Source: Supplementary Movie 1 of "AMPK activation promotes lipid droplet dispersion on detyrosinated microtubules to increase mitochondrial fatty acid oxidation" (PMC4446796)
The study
The authors load cultured cells with oleic acid (OA), a fatty acid that they store in lipid droplets, then change the nutrients in the medium and study where the droplets are, how they behave and how their fatty acids are used. Unless stated otherwise the cells are Vero fibroblasts.

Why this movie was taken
It is part of the description of droplet behaviour under different nutrient conditions. Live cells, single confocal sections. Nile red (red) marks lipid droplets; Hoechst (blue) marks nuclei. Four panels, left to right, each a different field: "+ Glucose/OA" (loaded, then 16 h more with glucose and OA); "Unloading + Glucose" (16 h without added OA, with glucose); "Unloading - Glucose" (16 h without OA or glucose); "Unloading - Glucose +NOC" (the same plus nocodazole, which depolymerises microtubules; 15 µM in the related experiments, but the duration for this movie is not stated). One image every 0.74 s for 1 min; the printed clock runs from 00:00 to 60:00, read here as seconds. No scale bar is given.

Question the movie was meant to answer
How do lipid droplets behave over one minute in each condition, and does this differ between the panels?

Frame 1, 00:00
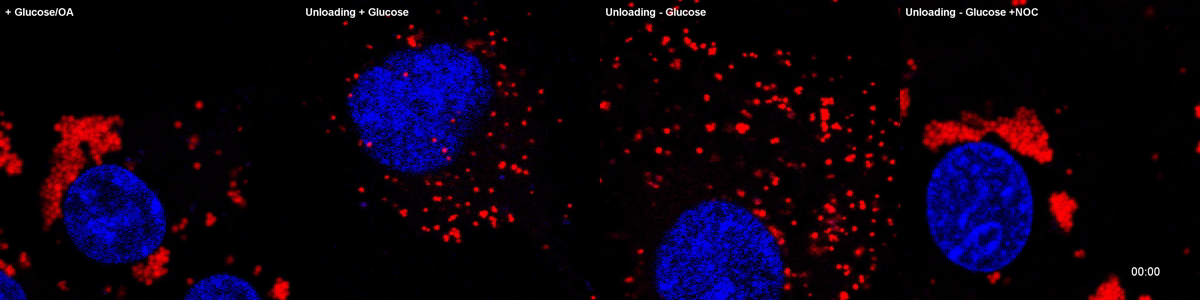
Each of these fibroblasts stores oleic acid as triglyceride in lipid droplets, which are oil cores wrapped in a phospholipid monolayer and its proteins. From other work, droplets fill from the ER when fatty acid is plentiful and release it through lipases or autophagy when fuel is short, largely for mitochondrial oxidation. They are too large to diffuse far through crowded cytoplasm, so long-range transport normally depends on kinesin and dynein on microtubules. The movie asks whether nutrient state changes droplet motion, and nocodazole tests the need for microtubules.

The cells already differ in how they arrange their stores. With glucose and OA, Nile red-stained droplets are mostly packed against the nucleus, with a few outliers. After unloading with glucose, the droplets are small and mostly separate around the nucleus; without glucose, they are spread widely through the cytoplasm, singly or in small groups. In the starved cell given nocodazole, they remain in dense masses capping the nucleus and beside it. The close-up resolves individual droplets there, so they are clustered rather than fused into one large drop.

Microtubules are therefore probably needed for starvation-induced dispersal, but these are single sections of different cells, and one frame cannot show movement.

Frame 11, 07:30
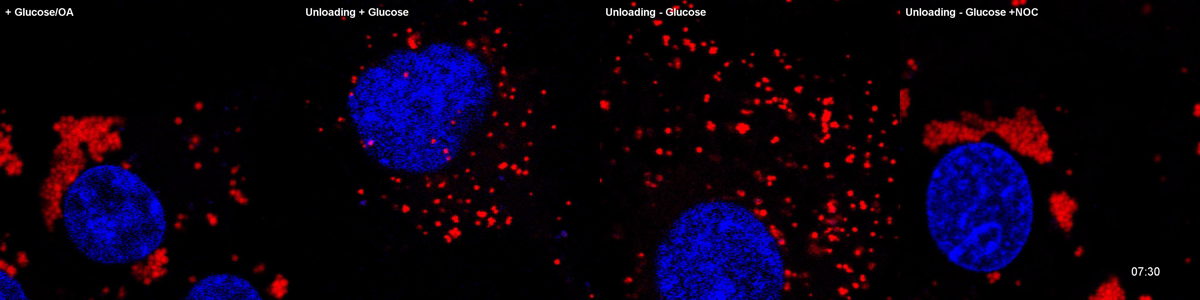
Most droplets stay where they are over these 7.5 seconds, but the glucose-fed unloaded cell already hauls one outward. An outlying droplet brightens as it enters the section and travels three or more of its own widths away from the nucleus, nearly all of it in the first 5 seconds, while the nucleus and the droplets over it hold still. One-way travel against a still background fits a motor pull, probably kinesin if microtubule plus ends point outward here, though local flow could do the same.

In the nocodazole-treated cell, the droplets hold their packing inside both masses, and a lone droplet between them barely shifts. Loss of microtubule tracks would explain this, though crowding or tethering could also hold them. The perinuclear mass in the glucose/OA cell also keeps its outline.

The starved cell's droplets only jostle, so their wide spread was probably built up over the preceding hours.

The clustered droplets' Nile red signal fades without shrinkage, which points to dye bleaching rather than lipid use within seconds.

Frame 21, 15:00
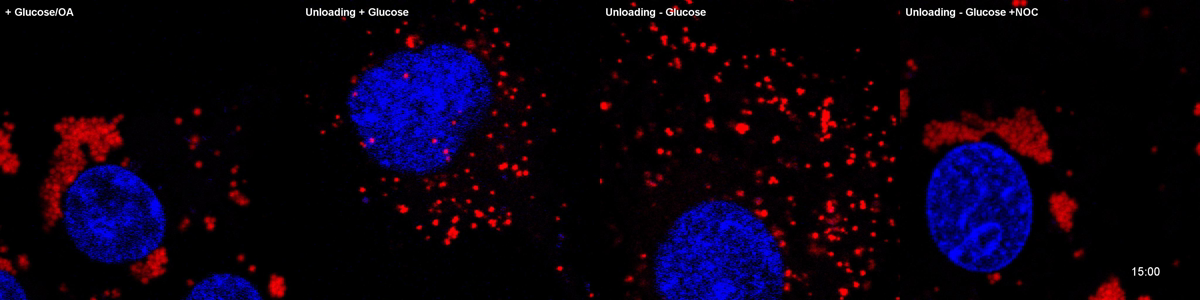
The glucose-fed unloaded cell shows how intermittent droplet transport can be. The outlying droplet that ran outward pauses, then jumps another two to three of its own widths away from the nucleus within one 0.74-second interval, just before 10 seconds, and stops again. Pause, burst and stop fit a motor engaging and letting go of a track better than thermal jostling, although a sudden local flow is possible.

In the starved cell, neighbouring droplets mostly shift by about their own width, and a few draw into a short chain. They could be pulled briefly or nudged together by moving cytoplasm, and contact alone does not show fusion or lipid transfer.

Under nocodazole, both large masses keep their packing, while a small group beyond the lateral mass pivots almost in place and a distant lone droplet drifts about two widths. Some local movement therefore persists, probably thermal or cytoplasmic, so small shifts elsewhere are not by themselves evidence of microtubule transport. The packed masses probably stay put because droplets are crowded or attached to one another, as in the glucose/OA cell.

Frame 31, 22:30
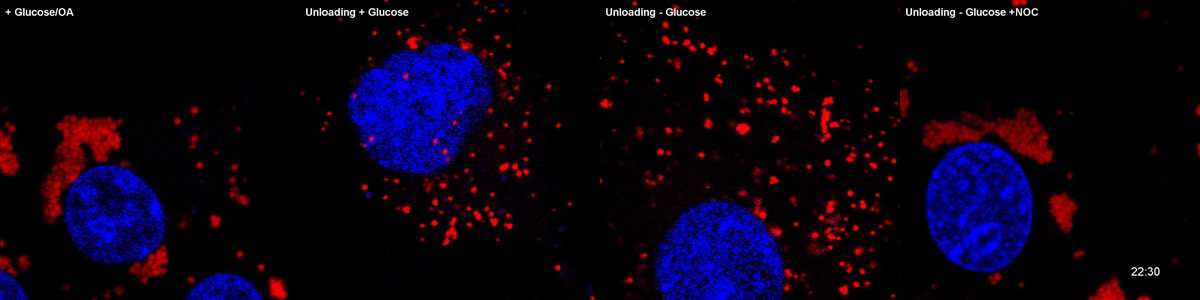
The starved cell now moves a droplet along its nucleus. At the nuclear rim, one droplet that had been still slides about two of its own widths along the envelope between about 18 and 21 seconds, until it overlaps a dimmer group. Its slight signal in the Hoechst channel helps to follow it. The nucleus does not shift, so this is a local pull or push, perhaps by motors on perinuclear microtubules. Most other droplets in this cell only jostle.

The glucose-fed unloaded cell holds its droplets tightest at the nucleus. Those within the Hoechst outline keep almost the same spacing, while several in the nearby cytoplasm shift by up to about two widths. The nuclear ones are probably cytoplasmic droplets pressed against the envelope or lodged in its folds. True nuclear droplets, known from other cell types, cannot be excluded in one section.

A dim group at the nuclear edge gradually brightens and sharpens, probably by moving into the focal plane, so it is not evidence of new lipid storage.

The packed masses with glucose/OA or nocodazole keep their shape.

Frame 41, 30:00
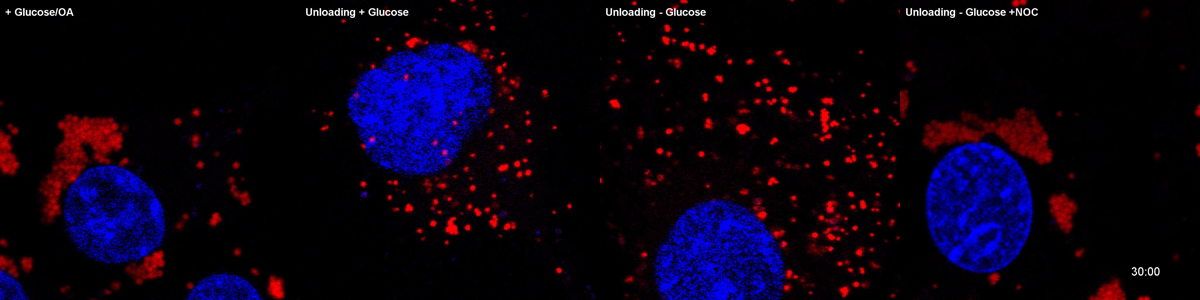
The glucose-fed unloaded cell is regrouping droplets over very short distances. In the main store beside its nucleus, an elongated chain draws into a compact, lobed clump, mostly between about 24 and 28 seconds, and the clump then persists; a small droplet sits just apart from it at the end. Brief motor pulls, cytoplasmic movement or adhesion between droplets could do this, and a chain tilting out of the section could also look shorter. The lobed outline argues against complete coalescence, because surface tension would round a fused oil drop, but the section cannot exclude fusion of individual members.

In the starved cell, the droplet that had slid along the nuclear rim reverses, emerges from the dim group and returns to about its starting place. Reversal on one path fits the opposing kinesin and dynein pulls inferred for droplets in hepatoma cells (PMC3815211), but a droplet on an elastic tether could also spring back. Most of its other droplets shift little.

The droplets over the glucose-fed nucleus again keep their spacing, and the packed masses with glucose/OA and nocodazole hold their shape.

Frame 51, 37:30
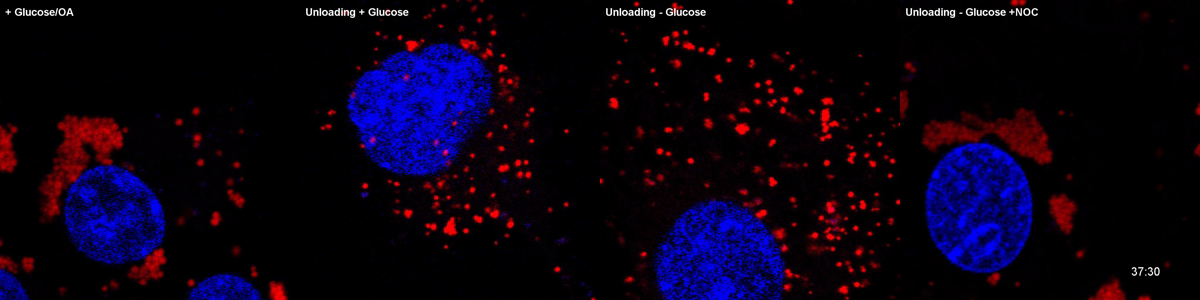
Droplets now make clear short runs in both unloaded cells. In the glucose-fed cell, a droplet well outside the nucleus parts from a dimmer neighbour and travels about four of its own widths toward the nuclear side, mostly between about 31 and 35 seconds, then halts against another small droplet. Inward travel fits dynein on microtubules radiating from near the nucleus, but no track is labelled here. In the starved cell, one droplet moves about three widths until it nears a second, and another shifts about two widths, while most of their neighbours stay in place. Directed movement is therefore possible with or without glucose, but few droplets move this way at any moment.

The regrouped clump stays lobed for another 7.5 seconds, so its members are more likely adhering, or sharing a tether, than passing in brief contact. The droplets within the Hoechst outline keep their spacing and the nucleus hardly drifts, so these are movements of single droplets rather than of the cell.

Both packed stores, with glucose/OA and under nocodazole, keep their outlines.

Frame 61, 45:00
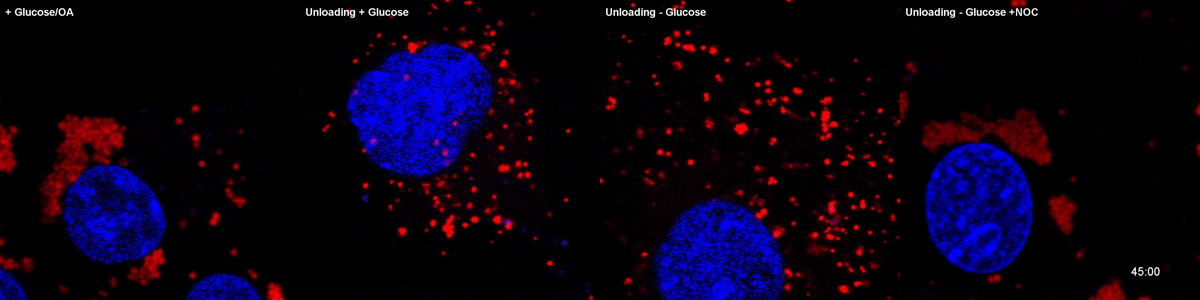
Droplet groups move in short bursts in both unloaded cells. In the glucose-fed cell, a small lobed group beside the nucleus barely shifts until about 41 seconds, then moves roughly two of its own widths away from the nucleus, mostly between 42 and 44 seconds, while the droplets over the nucleus stay put. The outlying droplet that ran outward in the first 10 seconds starts back toward the nucleus. Burst-like movement both ways fits kinesin and dynein pulling in turn, but local flow could contribute.

In the starved cell, the rim droplet slides along the envelope again, by two to three widths, passing across the dim group rather than stopping in it. Its repeated use of one path suggests a track or a narrow space along the nucleus.

The regrouped clump stays lobed as it elongates slightly, consistent with deformable adhesion rather than fusion. Two droplets in close contact near it separate, so not every contact lasts.

The packed stores with glucose/OA and nocodazole hold their outlines. Directed motion again appears with and without glucose.

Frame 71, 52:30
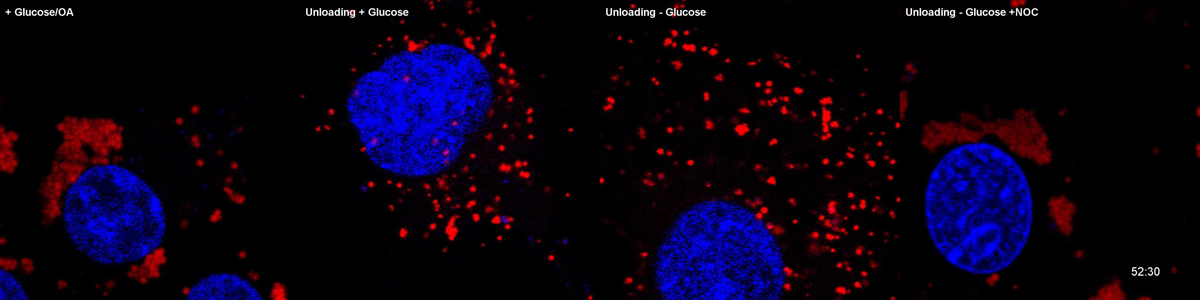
The glucose-fed unloaded cell is still remodelling small droplet contacts without moving its store as a whole. At the nuclear edge opposite the regrouped clump, loosely grouped droplets sharpen and draw into a short, uneven chain, mostly in the first half of the interval. Droplets probably moved both sideways and into the section, so the brighter Nile red signal there is not new lipid. Those over the nucleus barely change their spacing, showing that this is local cytoplasmic motion. The outlying droplet continues its slow return toward the nucleus.

Contacts differ in how long they last: a touching pair beside the nucleus stays joined without rounding into one drop, and the clump also remains lobed. Adhesion or a shared tether fits better than coalescence.

In the starved cell, the rim droplet completes its slide, about two more widths along the envelope, and then stops clear of the dim group. Most other droplets there show only small shifts, and the packed stores with glucose/OA and nocodazole keep their outlines. Starvation's dispersal therefore probably accumulates from such intermittent moves over hours.

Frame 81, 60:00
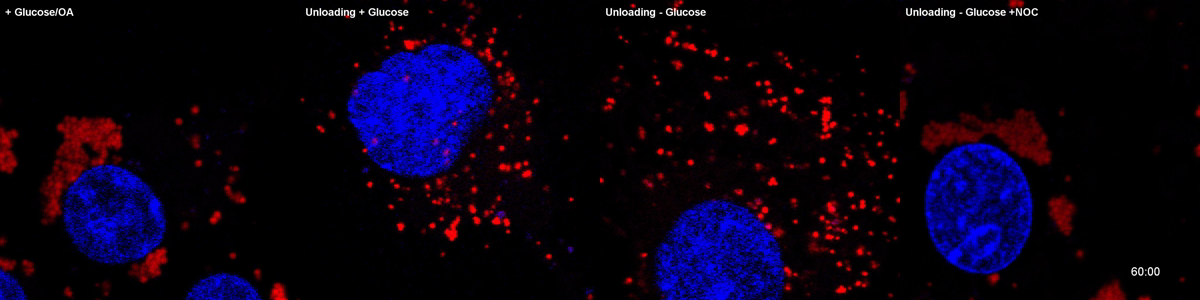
Droplets end the minute mostly confined, with no further long run in the starved cell. In the glucose-fed unloaded cell, the droplets over the nucleus keep their spacing, but the short chain at the nuclear edge comes apart at about 56 seconds, so its members were only loosely associated. The touching pair beside the nucleus and the lobed clump both persist without rounding up, so adhesion or a shared tether still fits better than fusion there.

The packed stores with glucose/OA or nocodazole keep their outlines. Over the whole minute, the conditions differ most in where droplets lie and how tightly they cluster. Short runs of several droplet widths occurred in both unloaded cells, but only in a few droplets. Starvation's wide spread was probably built from such intermittent microtubule-dependent moves over hours, and nocodazole probably blocked that build-up. With one cell per condition in a single section, modest differences in speed cannot be ruled out.

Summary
Vero cells store oleic acid as triglyceride in lipid droplets. Other work shows that droplets grow from the ER and can be carried along microtubules. At 00:00 the stores already differ. With glucose and OA, most droplets pack against the nucleus. After unloading with glucose, they are mostly separate around it, and without glucose they are spread widely. In the starved cell given nocodazole, they remain in dense masses at and beside the nucleus. Starvation's spread therefore probably needed microtubules over the preceding hours.

During the minute these layouts persist. Most droplets jostle locally, but a few in both unloaded cells make short directed runs. With glucose, an outlying droplet runs outward in two bursts before 10 s and later drifts back, a second runs inward at about 31–35 s, and a lobed group moves outward at about 42–44 s. A chain there also compacts into a lobed clump at about 24–28 s. Without glucose, a droplet slides along the nuclear rim, returns, and slides again between about 18 and 51 s, and others run two to three widths at about 30–38 s. The packed masses hold their outlines to 60:00. Their Nile red signal fades without shrinkage, so bleaching is likelier than rapid lipid use.

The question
The movie answers this partly. Droplet arrangement clearly differs between panels and lasts from 00:00 to 60:00: packed with glucose/OA or nocodazole, separate after unloading with glucose, widely dispersed without it. Packed droplets keep their places, as the 00:00, 30:00 and 60:00 frames show. Separate droplets mostly shift a little: over 7.5 s, typically about 0.3 of a droplet width without glucose and 0.6 with it, so this starved cell is not the faster one. Directed runs of two to four widths appear in both unloaded cells, and none crosses a cell. Under nocodazole the masses stay packed and most lone droplets barely move, although one distant droplet drifts about two widths by 15:00, so not all movement needs microtubules. Other work found several highly mobile droplets in starved mouse fibroblasts (PMC7184029). One field per condition, one section and unresolved crowding leave modest speed differences open.

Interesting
1. Touching droplets stay lobed instead of rounding up, notably the clump from about 28 s to 60:00. They may adhere or share a tether. Confidence is moderate, because a single section could hide partial fusion. Fast z-stacks with a surface-protein marker, or lipid transfer measured by photobleaching single droplets, would test this.

2. Droplets within the Hoechst outline keep their spacing while nearby cytoplasmic droplets move. They may be lodged in envelope folds or lie inside the nucleus. The confinement is fairly certain, but the location is not. Lamin or inner-membrane labelling in z-stacks, or electron microscopy, would separate these options.

3. Packed droplets dim more than separate ones in the same cells: by about 30% against 20% with glucose/OA, and 50% against 30% with nocodazole. Separate droplets might regain unbleached dye from their surroundings more easily. Confidence is low, because few separate droplets could be compared, the display is partly saturated and focus shifts. Raw intensities, a photostable dye and local photobleaching with tracking would test it.

